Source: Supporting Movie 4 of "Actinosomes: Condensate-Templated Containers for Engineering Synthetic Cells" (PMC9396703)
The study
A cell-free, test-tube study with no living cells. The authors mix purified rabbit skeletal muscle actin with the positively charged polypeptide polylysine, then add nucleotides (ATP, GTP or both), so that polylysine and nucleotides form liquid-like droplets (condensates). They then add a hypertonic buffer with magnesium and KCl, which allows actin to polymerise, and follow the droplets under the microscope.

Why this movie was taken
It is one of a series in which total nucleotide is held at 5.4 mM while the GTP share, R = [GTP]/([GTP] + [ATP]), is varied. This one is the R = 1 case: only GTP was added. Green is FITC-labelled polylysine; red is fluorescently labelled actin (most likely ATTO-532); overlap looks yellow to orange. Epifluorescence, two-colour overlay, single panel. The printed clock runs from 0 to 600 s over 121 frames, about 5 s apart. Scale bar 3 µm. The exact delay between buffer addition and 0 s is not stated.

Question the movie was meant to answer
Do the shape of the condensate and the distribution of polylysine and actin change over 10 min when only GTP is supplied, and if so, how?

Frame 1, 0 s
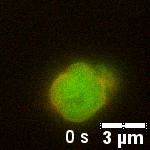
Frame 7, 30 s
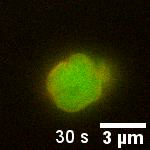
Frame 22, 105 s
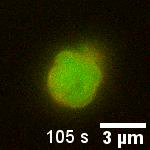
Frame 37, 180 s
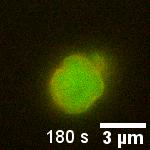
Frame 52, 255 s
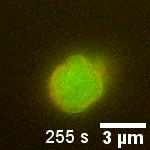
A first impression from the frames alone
Coalescence stays arrested for 10 min with GTP alone. Seen: the lobe and free notch persist through 600 s, and the attached body remains a separate bump at least until about 530 s. Known: unimpeded liquid polylysine coacervates of this size should fuse and round up in far less than seconds. Inference: a solid-like actin skin, a gelled polylysine-GTP interior, or both, existed before 0 s. Lack of crumpling would then not mean that actin failed to assemble; the condensate may have been locked earlier. A gel of polylysine and GTP (guanine stacking) without actin is an alternative the background does not consider.

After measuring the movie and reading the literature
Actin-coated GTP droplets touch but do not merge
In one movie, a lumpy polylysine-GTP droplet with actin at its edge keeps its notch and an attached smaller body for ten minutes and turns almost as one rigid piece; the authors already say that actin keeps such droplets from merging, and the cause was not tested here.

The tests that would name the cause could not be run: there are no actin-free GTP droplets, no bleaching recovery, no fusion assay, no filament stain at R = 1 and no z-stack of this object. What follows is one condensate in one movie.

Two bare polylysine droplets should merge quickly. Published polylysine-UTP droplets have eta/gamma near 0.012 s/µm, which scales to about 0.02 s here (inference across nucleotide, salt and chain length). In this GTP-only condensate the notch beside the lobe keeps a mean depth of about 140 nm in all six 100 s bins with no trend (p = 0.21). All 121 frames exceed the 95th percentile of a simulated smooth ellipse, although the weakest barely does. Notch, far-side flat and attached body turn together by about 50 degrees; body-notch angle is 95 ± 4 degrees and the fluctuations correlate (r = 0.85). The match is not perfect: the angle drifts 8 degrees and contour correlation falls to 0.92. Tumbling could explain this, as it could the swings in area and aspect ratio. The attached body persists to 600 s.

The likeliest reason is an actin coat laid down before the salt (about 65%). An actin line is visible at the edge from frame 1, though measured rim/core enrichment is slight (0.94-1.10). At R = 0.7, droplets with actin inside are large and round, whereas those coated before KCl are small and clustered, without magnesium in either. That is one image pair by eye, and KCl during growth may itself help merging. A clustered R = 0.7 sample stays unmerged for nearly two hours. Against a universal block, a joined pair at R = 0.8 smooths by 35 s and the Movie 2 body rounds in about 4 s, both while losing polylysine. This leaves a gelled polylysine-GTP interior open (about 18%).

The source paper covers most of this: R = 1 droplets are stable without shape change, Fig 2a shows this very condensate, connected condensates are noted, and actin is said to stabilise droplets, 'preventing their coalescence'. New is only the measured persistence and co-rotation of this one cluster.

A side point: the authors attribute stability to too little ATP, yet the actin buffer carries 0.4 mM ATP, and 5 mM added nucleotide plus 0.4 mM equals the quoted 5.4 mM. R = 1 may then not be ATP-free, and stability would not prove that actin stayed monomeric. Phalloidin at R = 1 and actin-free GTP droplets would settle it. Overall: real, ordinary and largely reported.

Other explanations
1. Gelled polylysine-GTP interior, with or without a coat (about 18%). For: fits the rigid turning equally; R = 0.8 and Movie 2 bodies, which contain ATP, do reshape while this GTP-only one does not (n = 1 each). Against: unmerged clusters also occur at R = 0.7; two searches found no such gel, which is weak evidence. Not excluded. 
2. Separate droplets held by electrostatic stickiness, partly overlapping in projection (about 14%). For: the paper links connected structures to lowered surface potential; the attached body is at another focus. Against: the lobe is in focus and continuous in green with the body. For the attached body alone this is as good as the coat. 
3. Slow viscous relaxation or surface adhesion (about 3%). Against: the object tumbles; notch depth has no trend.

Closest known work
PMC9396703 (opened, the source) is nearest: it states that actin stabilises the droplets and prevents coalescence. Left as new: only the measurement that this one cluster keeps its notch and turns together for 600 s. 
PMC12147158 (opened, passages): nearest outside paper; engineered surface proteins stop coalescence of polylysine/polyaspartate coacervates for over a week; different protein, dynamic layer, no actin in passages read. 
PMC7492283 (opened, passages): bare polylysine-UTP droplets are viscous fluids with fast fusion; comparison rate only. 
PMC9961026 (opened, passages): review showing actin at the edge of polylysine/polyglutamate coacervates. 
PMC8924231, PMC11788481 (openings only, not opened): kinetically arrested condensate fusion by other causes.

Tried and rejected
Rounding over time: only fluctuations. Loss of the attached body after 530 s: red signal persists. First lobe tracker jumped between lobe and attached body; replaced. Solidity was insensitive (0.958-0.975); notch depth against a simulated ellipse used instead. Movie 5 segmentation merged neighbours and was discarded. Fig 2a R = 0.8 and Movie 2 do reshape, but with polylysine loss, so they are counter-evidence rather than clean fusion controls. No positive control of a merging pair in an R = 1 sample was available.

